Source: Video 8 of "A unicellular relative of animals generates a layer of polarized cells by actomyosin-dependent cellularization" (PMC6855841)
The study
S. arctica is a unicellular relative of animals. It grows as a walled coenocyte (one cell with many nuclei), which later divides into individual cells (cellularization) that are released. The authors use live imaging, stained fixed cells, gene expression over time and cytoskeletal inhibitors to study how this happens.

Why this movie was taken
It is part of the inhibitor tests. Synchronized cultures pre-grown for 62 h were imaged live with blebbistatin, an inhibitor of Myosin II ATPase activity. Red is FM4-64, a plasma membrane dye. Two coenocytes are shown, named by their stage at the start: left column, "early polarized cell layer formation stage"; right column, "early polarized growth stage". Top row, top view; bottom row, middle section of the same coenocyte. Both are treated; there is no untreated control here. Epifluorescence, one frame every 5 min; the printed clock runs from 00:00 to 06:00, which fits hours:minutes. Scale bar 10 µm.

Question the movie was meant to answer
What happens to the plasma membrane and the coenocyte when Myosin II is inhibited at each of these two stages?

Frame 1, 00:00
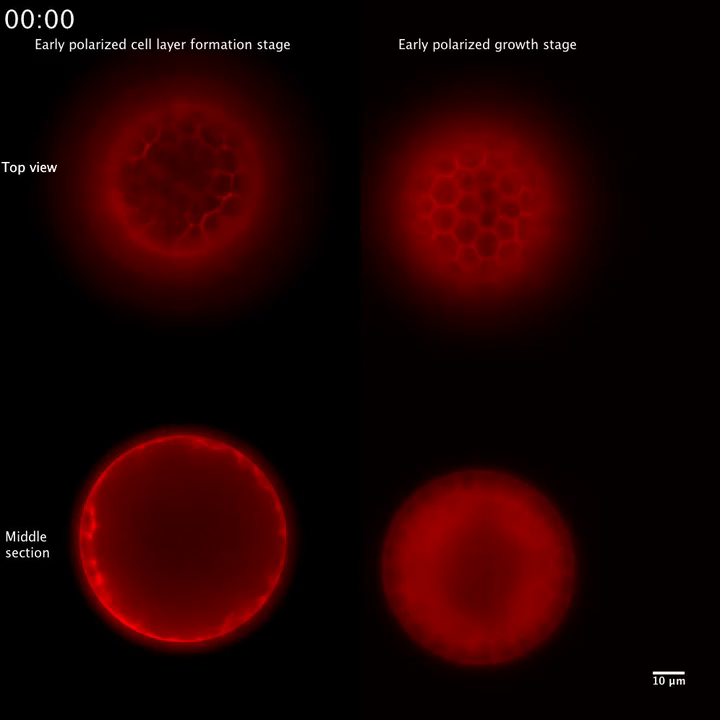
Each *S. arctica* coenocyte is a single walled cell with many nuclei in shared cytoplasm. From other work on this species, nuclei spaced along the cortex are separated by furrows that start at the surface and advance inward with actin at their front. When the furrows meet at the centre, the epithelium-like layer abruptly comes apart into single cells ("Flip"), which are released later (PMC13710129). Blebbistatin blocks Myosin II's ATPase, so the movie asks whether the motor is needed to deepen and hold furrows, or to finish separating the cells. FM4-64 marks the membrane but not the nuclei, actin or myosin.

The earlier-stage coenocyte, about 65 µm across, has only begun to partition. Its plasma membrane forms a nearly continuous rim with small, uneven inward folds in middle section, and from above only fragments of a polygonal network. Furrows of untreated coenocytes in this study start as straight, thin spokes, so these ragged folds may already be affected by the drug. The later-stage coenocyte, about 60 µm across, has already divided its visible surface into a honeycomb roughly 6–8 µm per unit. In middle section, faint compartments line its periphery around a dimmer centre, but out-of-focus epifluorescence hides how deep the furrows reach and whether the units are closed at their inner ends. The honeycomb probably formed before the drug acted, so this coenocyte mainly tests the later steps.

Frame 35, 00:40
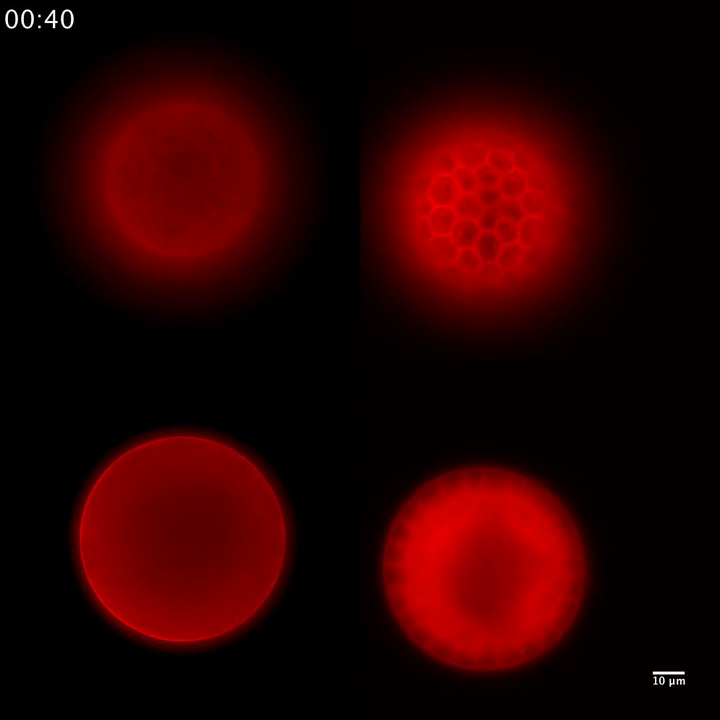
The earlier-stage coenocyte loses its shallow furrows, so early invagination appears to be reversible when Myosin II is blocked. The membrane folds shrink within 10 minutes and are almost gone by 00:20, the most prominent cluster lasting longest. By 00:40 the network fragments have vanished from above and the plasma membrane is a smooth rim lining an unchanged outline. The rim stays sharp, so focus drift is unlikely to explain this. Probably actomyosin tension was holding the folds in, and without it membrane tension or cytoplasmic pressure flattened them against the wall.

The later-stage coenocyte keeps its honeycomb, with no sign of units fusing. Its peripheral compartments become clearer and its diameter rises by about 5%, suggesting that growth continues. These deeper furrows may be stabilized by added membrane, actin or adhesion, though none is labelled. The stronger FM4-64 signal could mean more membrane or simply continued dye uptake.

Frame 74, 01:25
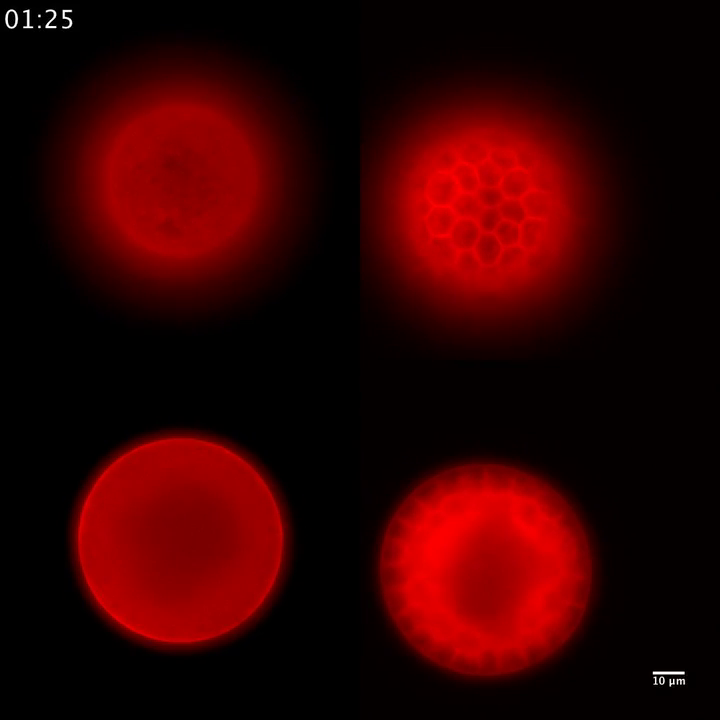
The earlier-stage coenocyte stays undivided: its plasma membrane remains a smooth rim in middle section, no polygons return from above, and its diameter holds near 64 µm. That argues against a brief relaxation followed by recovery, and fits a continuing need for Myosin II to build and hold furrows. FM4-64 rises in its interior, with an abrupt jump at 01:00 in rim, interior and top view together, which points to dye or illumination rather than uptake. The rim then fades back while the interior stays brighter, so slower endocytosis may also be carrying dye inward.

The later-stage coenocyte keeps expanding as a partitioned layer. Its diameter increases gradually from about 63 to 66 µm, its peripheral compartments stand out more clearly, and rounded profiles appear beneath them as a partial second tier. The dim core nevertheless stays about 28 µm wide, whereas in an untreated coenocyte of this study furrows close over the core in roughly 20 minutes once a layer of similar depth exists. Inward closure may therefore be stalled, or this coenocyte may already be past Flip, since DMSO-treated coenocytes after Flip also show rounded peripheral cells around a dim interior. The same polygons can be followed from above without fusing or visibly subdividing. Expansion seems able to continue despite blebbistatin, but residual Myosin II activity cannot be excluded.

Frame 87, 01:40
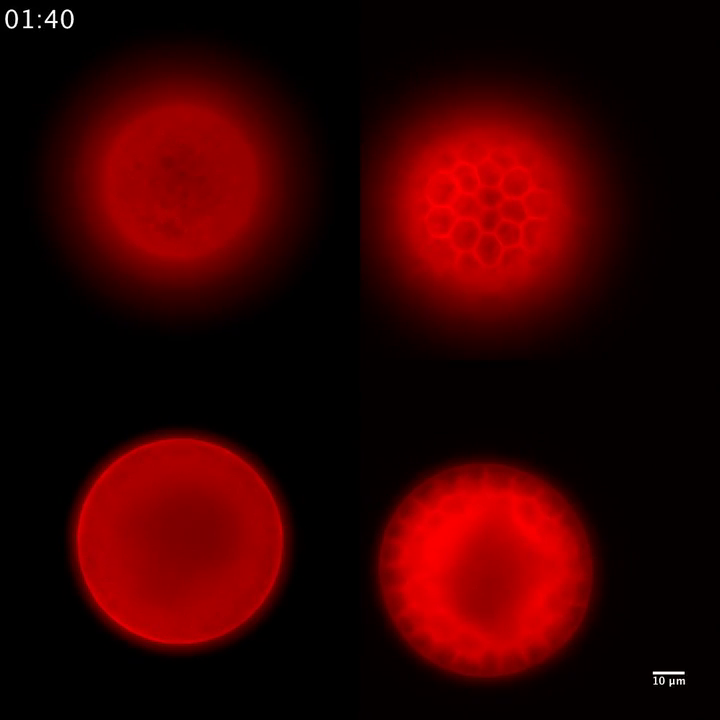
The earlier-stage coenocyte remains undivided after a further 15 minutes with Myosin II inhibited. Its plasma membrane is still a smooth rim and its diameter is steady at about 64 µm. The cytoplasm just beneath the membrane becomes faintly mottled, with small patches that exclude FM4-64 in middle section and similar dark spots from above. These are probably cortical nuclei: dye-excluded spots of this kind are read as nuclei in other work (PMC13710129), and they lie under the surface of an untreated coenocyte just before its furrows form. Small vacuoles remain possible. The spots do not connect to the rim as furrows would, so they are not evidence that invagination has restarted.

The later-stage coenocyte barely changes. The same polygons persist from above, the membranes between peripheral compartments stay in place around the same dim core, and any further expansion is about 1%, too small to read as more than continued slow growth. The established partitions therefore still hold under conditions in which the shallow folds of the earlier coenocyte collapsed, although without labelled myosin the degree of inhibition in each is unknown.

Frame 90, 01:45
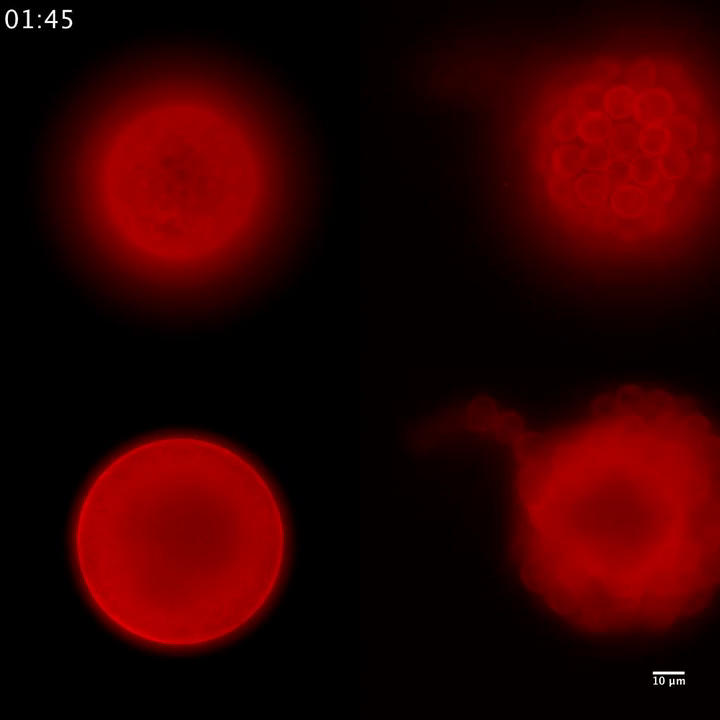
The later-stage coenocyte breaks open within one 5-minute interval, and its layer comes apart into individual cells, so cells partitioned before or early in the treatment can separate and escape despite blebbistatin. The smooth outer boundary gives way to a knobbly surface of rounded cells. From above, the shared polygon edges become separate, partly overlapping circles, and in middle section a short string of round cells trails from the mass. These cells look membrane-bound, which suggests that at least some compartments had closed at their inner ends.

The mass also shifts by about 45 µm and loosens around its dim centre. Such an abrupt change suggests that the unstained wall ruptured under internal pressure and let crowded cells spring apart and round up; the earlier expansion may have included swelling, not only growth. Suddenness alone does not implicate the drug: an untreated coenocyte in this study also widened slowly and then opened within 5 minutes. That coenocyte first held rounded cells inside its wall for about 3 hours after Flip, a waiting phase not evident here, so premature opening remains possible.

The earlier-stage coenocyte remains intact and undivided, with a smooth membrane rim.

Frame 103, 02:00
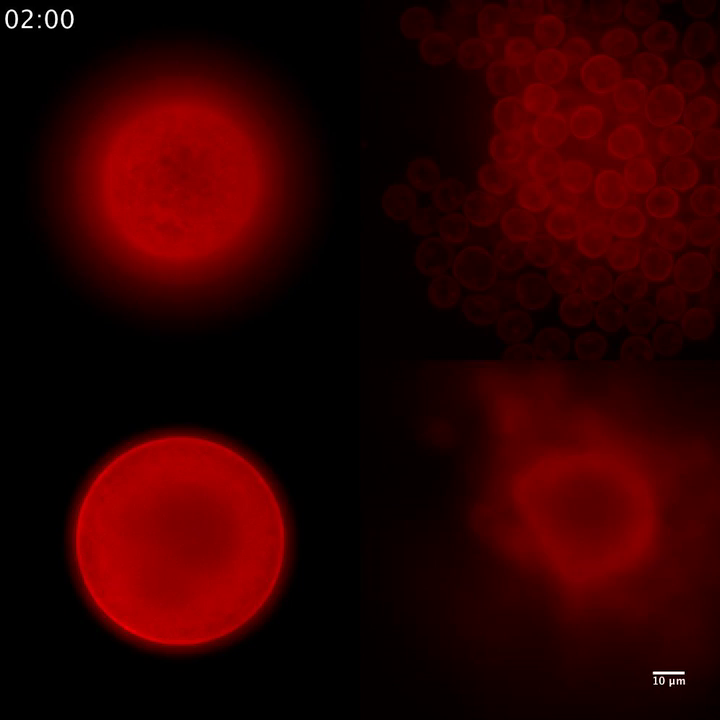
The later-stage coenocyte completes its break-up into free cells, so the cells hold together as separate units once the shared layer is gone. The clump is nearly stable until 01:50. Within the next 5 minutes it collapses outward, and dozens of round, FM4-64-outlined cells spread well beyond the former boundary. Loss of wall confinement and weak cell-cell attachment probably explain this passive scattering; none of the cells visibly moves by crawling or swimming. Most are about 10 µm across, wider than the original 6–8 µm polygons, as expected if cells elongated inward rounded up, though growth may contribute. They show no obvious fusion or lysis, strengthening the case that their membranes had closed.

In middle section, an angular, dim-centred body just over 40 µm wide remains where the dim core was. It may be residual central cytoplasm or a vacuole, or cells around a cavity; defocus prevents a choice.

The earlier-stage coenocyte still has a smooth rim and no returning furrows. It has begun to widen, by about 1% since 01:45, and the dye-excluding spots beneath its rim are slightly clearer.

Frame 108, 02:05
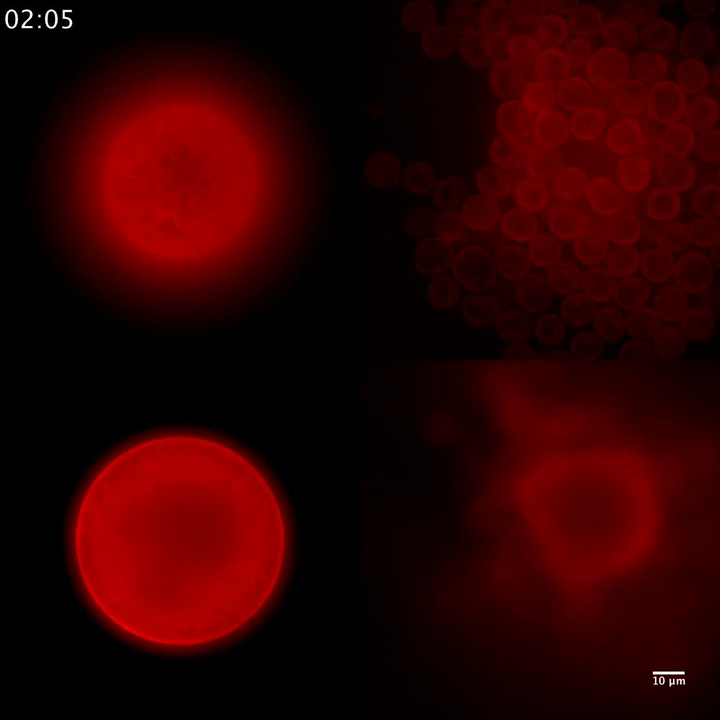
The released cells settle after the burst, so the energetic phase of dispersal seems to be over within about 20 minutes of the layer breaking open. Many outer cells hold their places, while others slide by up to about a cell diameter and a few at one edge spread into a loose chain. This uneven, passive-looking shuffling fits rounded cells rolling off a pile with weak attachment, though drift in the medium would look similar. Their FM4-64 outlines stay closed and separate, with no clear fusion or lysis.

Cells above the dim-centred body part to leave a gap about 15 µm wide, roughly over its centre. The body keeps its width of about 40 µm, with only slight shape change. That alignment modestly favours cells arranged around a cavity, but diffuse FM4-64 signal in the gap leaves residual cytoplasm possible.

The earlier-stage coenocyte is unchanged: intact, smooth-rimmed and undivided, with no returning furrows.

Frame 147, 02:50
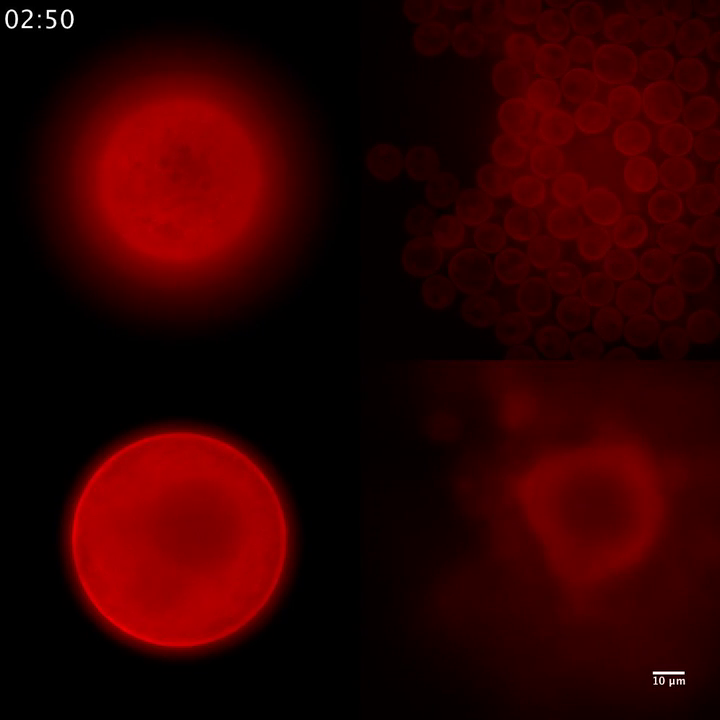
The earlier-stage coenocyte now enlarges without dividing, so expansion can proceed without the furrows that were lost under blebbistatin. Its diameter rises gradually from about 65 to 67 µm, roughly 8% in volume if it stays spherical, and the section near its top widens too. The membrane rim remains smooth and sharp, with no folds in middle section and no polygons from above. Growth or osmotic swelling could both explain this. The dim interior zone becomes rounder and better defined, probably an FM4-64-poor vacuole, although defocus makes its edges uncertain. The dye-excluding spots beneath the rim, probably nuclei, persist without being joined by membrane.

The released cells remain round and separate, with no visible division, fusion or lysis, so they keep their integrity for an hour after release. They shift by less than about a cell diameter as the pile settles. Their outlines lose contrast against their interiors, which fits dye internalization but also bleaching or a focus change. The angular central body persists, still unresolved.

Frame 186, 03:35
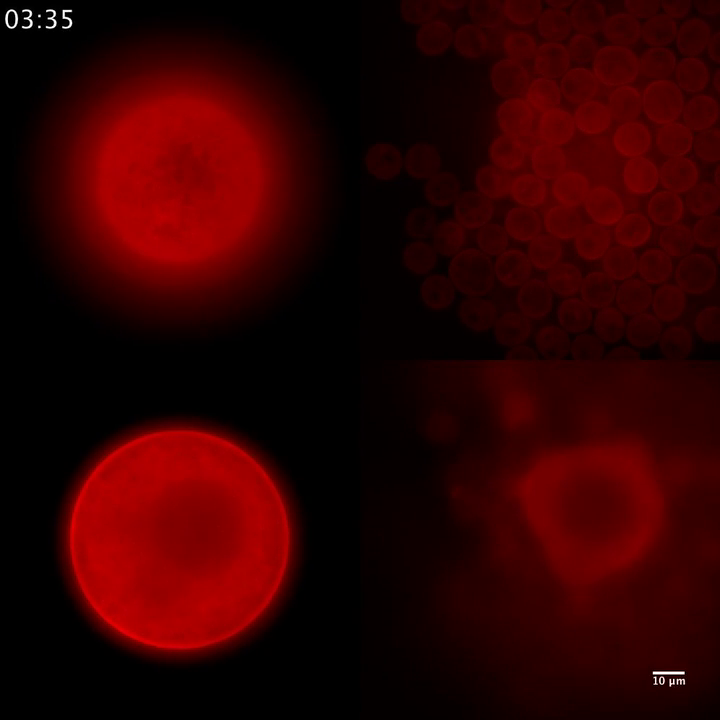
The earlier-stage coenocyte keeps expanding slowly as one undivided compartment, so it still has no furrows more than three hours after they were lost under blebbistatin. Its diameter creeps from about 67 to 68 µm without a jump, and the section near its top widens in step, which argues against a focus change. The plasma membrane must be gaining area or stretching, yet it stays a smooth rim. The coenocyte's boundary therefore seems intact, making rupture or general collapse a poor explanation for the missing furrows, though failing water balance cannot be separated from growth. The cytoplasm looks slightly patchier around the persistent dim, probably vacuolar, zone, with no folds reaching in from the rim.

The released cells remain round and separate, mostly holding their places, with no visible division, fusion or lysis. FM4-64 now fills many of them almost evenly, which continues to fit dye internalization. The angular central body is essentially unchanged, so it is a stable remnant or cluster rather than something still breaking up.

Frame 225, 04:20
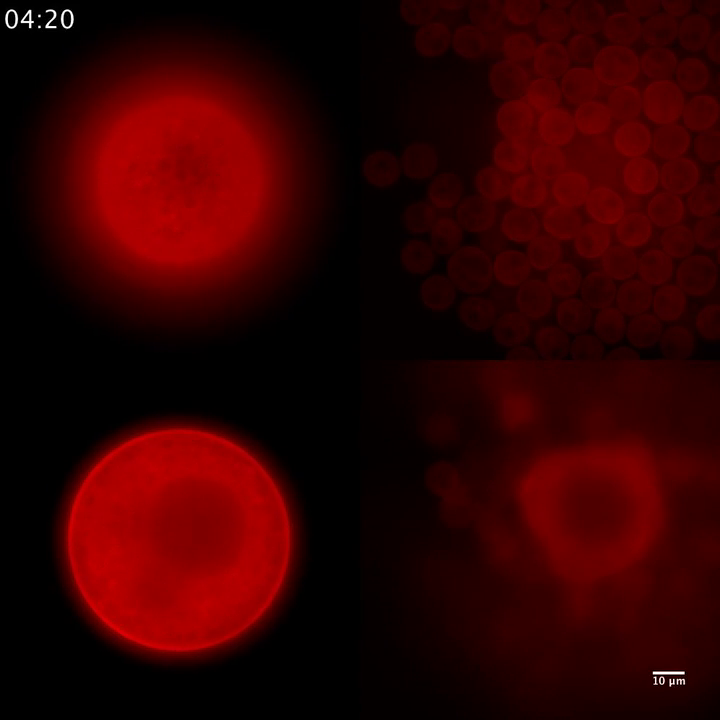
The earlier-stage coenocyte still enlarges without partitioning, so four hours under blebbistatin have brought no delayed return of furrows. Its diameter rises gradually from about 68 to 69 µm, and its plasma membrane remains a sharp, smooth rim. Inside, the FM4-64-poor zone is a better-defined sphere nearly 30 µm wide, surrounded by finely grained cytoplasm. That fits a large vacuole displacing cytoplasm outward, and water uptake into it may contribute to the expansion, although the zone itself does not clearly widen. Small dye-excluding spots persist beneath the upper surface and stand out slightly more beneath the rim, probably cortical nuclei, though small vacuoles are possible. No membrane connects them into polygons, so the cortex is not being divided.

The released cells stay round and separate, shifting by only a fraction of a cell diameter, with no clear division, fusion or lysis. Several contain small FM4-64-poor spots, perhaps nuclei or vacuoles. The central body holds its shape.

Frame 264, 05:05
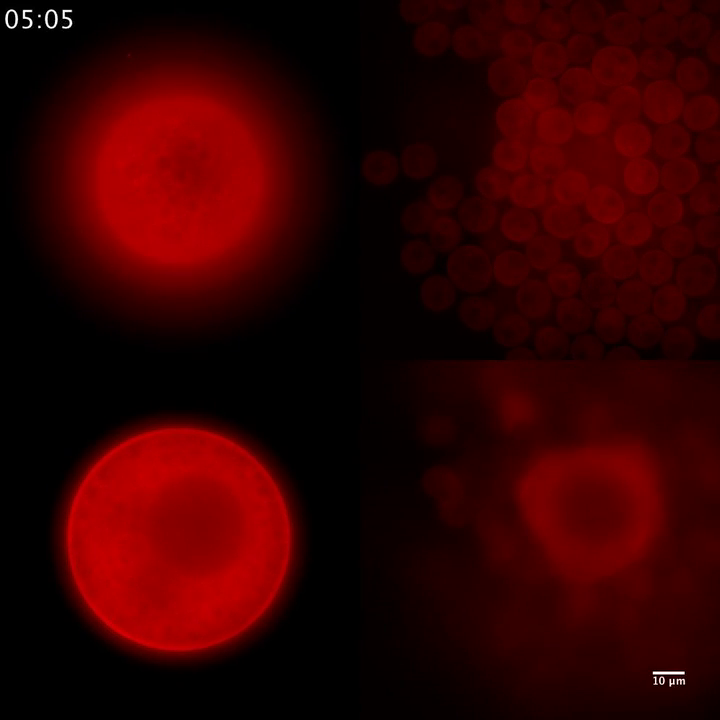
The earlier-stage coenocyte stays a single undivided compartment and its expansion has almost stalled. Its diameter rises by less than 1%, to nearly 70 µm, so the driving force may be running down or the wall may be resisting further stretch. The plasma membrane is still a smooth rim with no folds, and the probable vacuole keeps its width, so vacuole swelling does not explain what little expansion remains. The FM4-64-poor spots beneath the rim and the upper surface persist without a clear change. Cortical nuclei are the likelier reading, but no membrane grows between them, so even if nuclei are there, they are not being enclosed.

The released cells remain round and separate and hardly move, with no clear growth, division, fusion or lysis. Many keep an FM4-64-poor spot inside, which fits a stable nucleus or vacuole. The central body is little changed.

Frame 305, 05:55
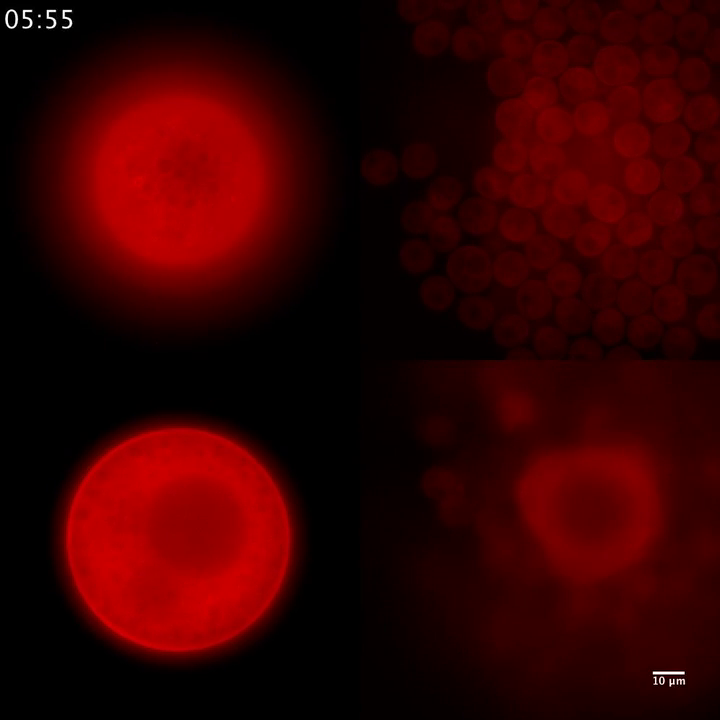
The earlier-stage coenocyte ends nearly six hours of blebbistatin as one undivided compartment, and its expansion has effectively stopped at about 70 µm. Its plasma membrane remains a smooth rim. The FM4-64-poor spots just beneath it persist, as does the probable vacuole at the same width. The spots fit cortical nuclei, or small vacuoles, set off by dye-loaded internal membranes, but no membrane extends between them.

The released cells stay round, separate and almost motionless, so the separated state is stable for about four hours after release. The central body becomes slightly rounder as a faint tapered corner recedes, which fits slow relaxation of a cohesive remnant or settling of cells beside it. Together, the two coenocytes suggest that Myosin II is needed to hold and deepen early furrows but less so once partitions are established. The first part agrees with other work in which inhibiting Myosin II abolished invagination (PMC13710129). The contrast between stages rests on one coenocyte each, and drug potency over these hours is unknown.

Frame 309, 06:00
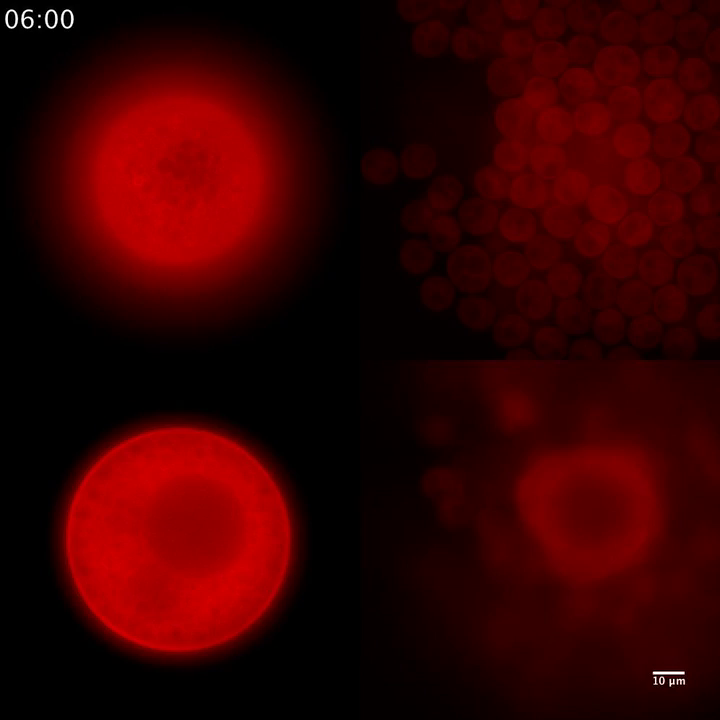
Neither coenocyte visibly changes state in this last 5 minutes, so both outcomes hold to the end of the movie. The earlier-stage coenocyte is still one undivided compartment about 70 µm across, its smooth plasma membrane rim enclosing the same probable vacuole, just under 30 µm wide. The FM4-64-poor spots beneath the rim and the upper surface remain, with no step toward partitioning.

The released cells remain round, separate and in place, and the central body keeps its shape. Six hours therefore end with no sign of delayed furrowing in one coenocyte or of cells rejoining in the other. Because the drug was not washed out, the movie cannot show whether the undivided coenocyte could still cellularize if Myosin II activity returned, or whether it had lost that capacity.

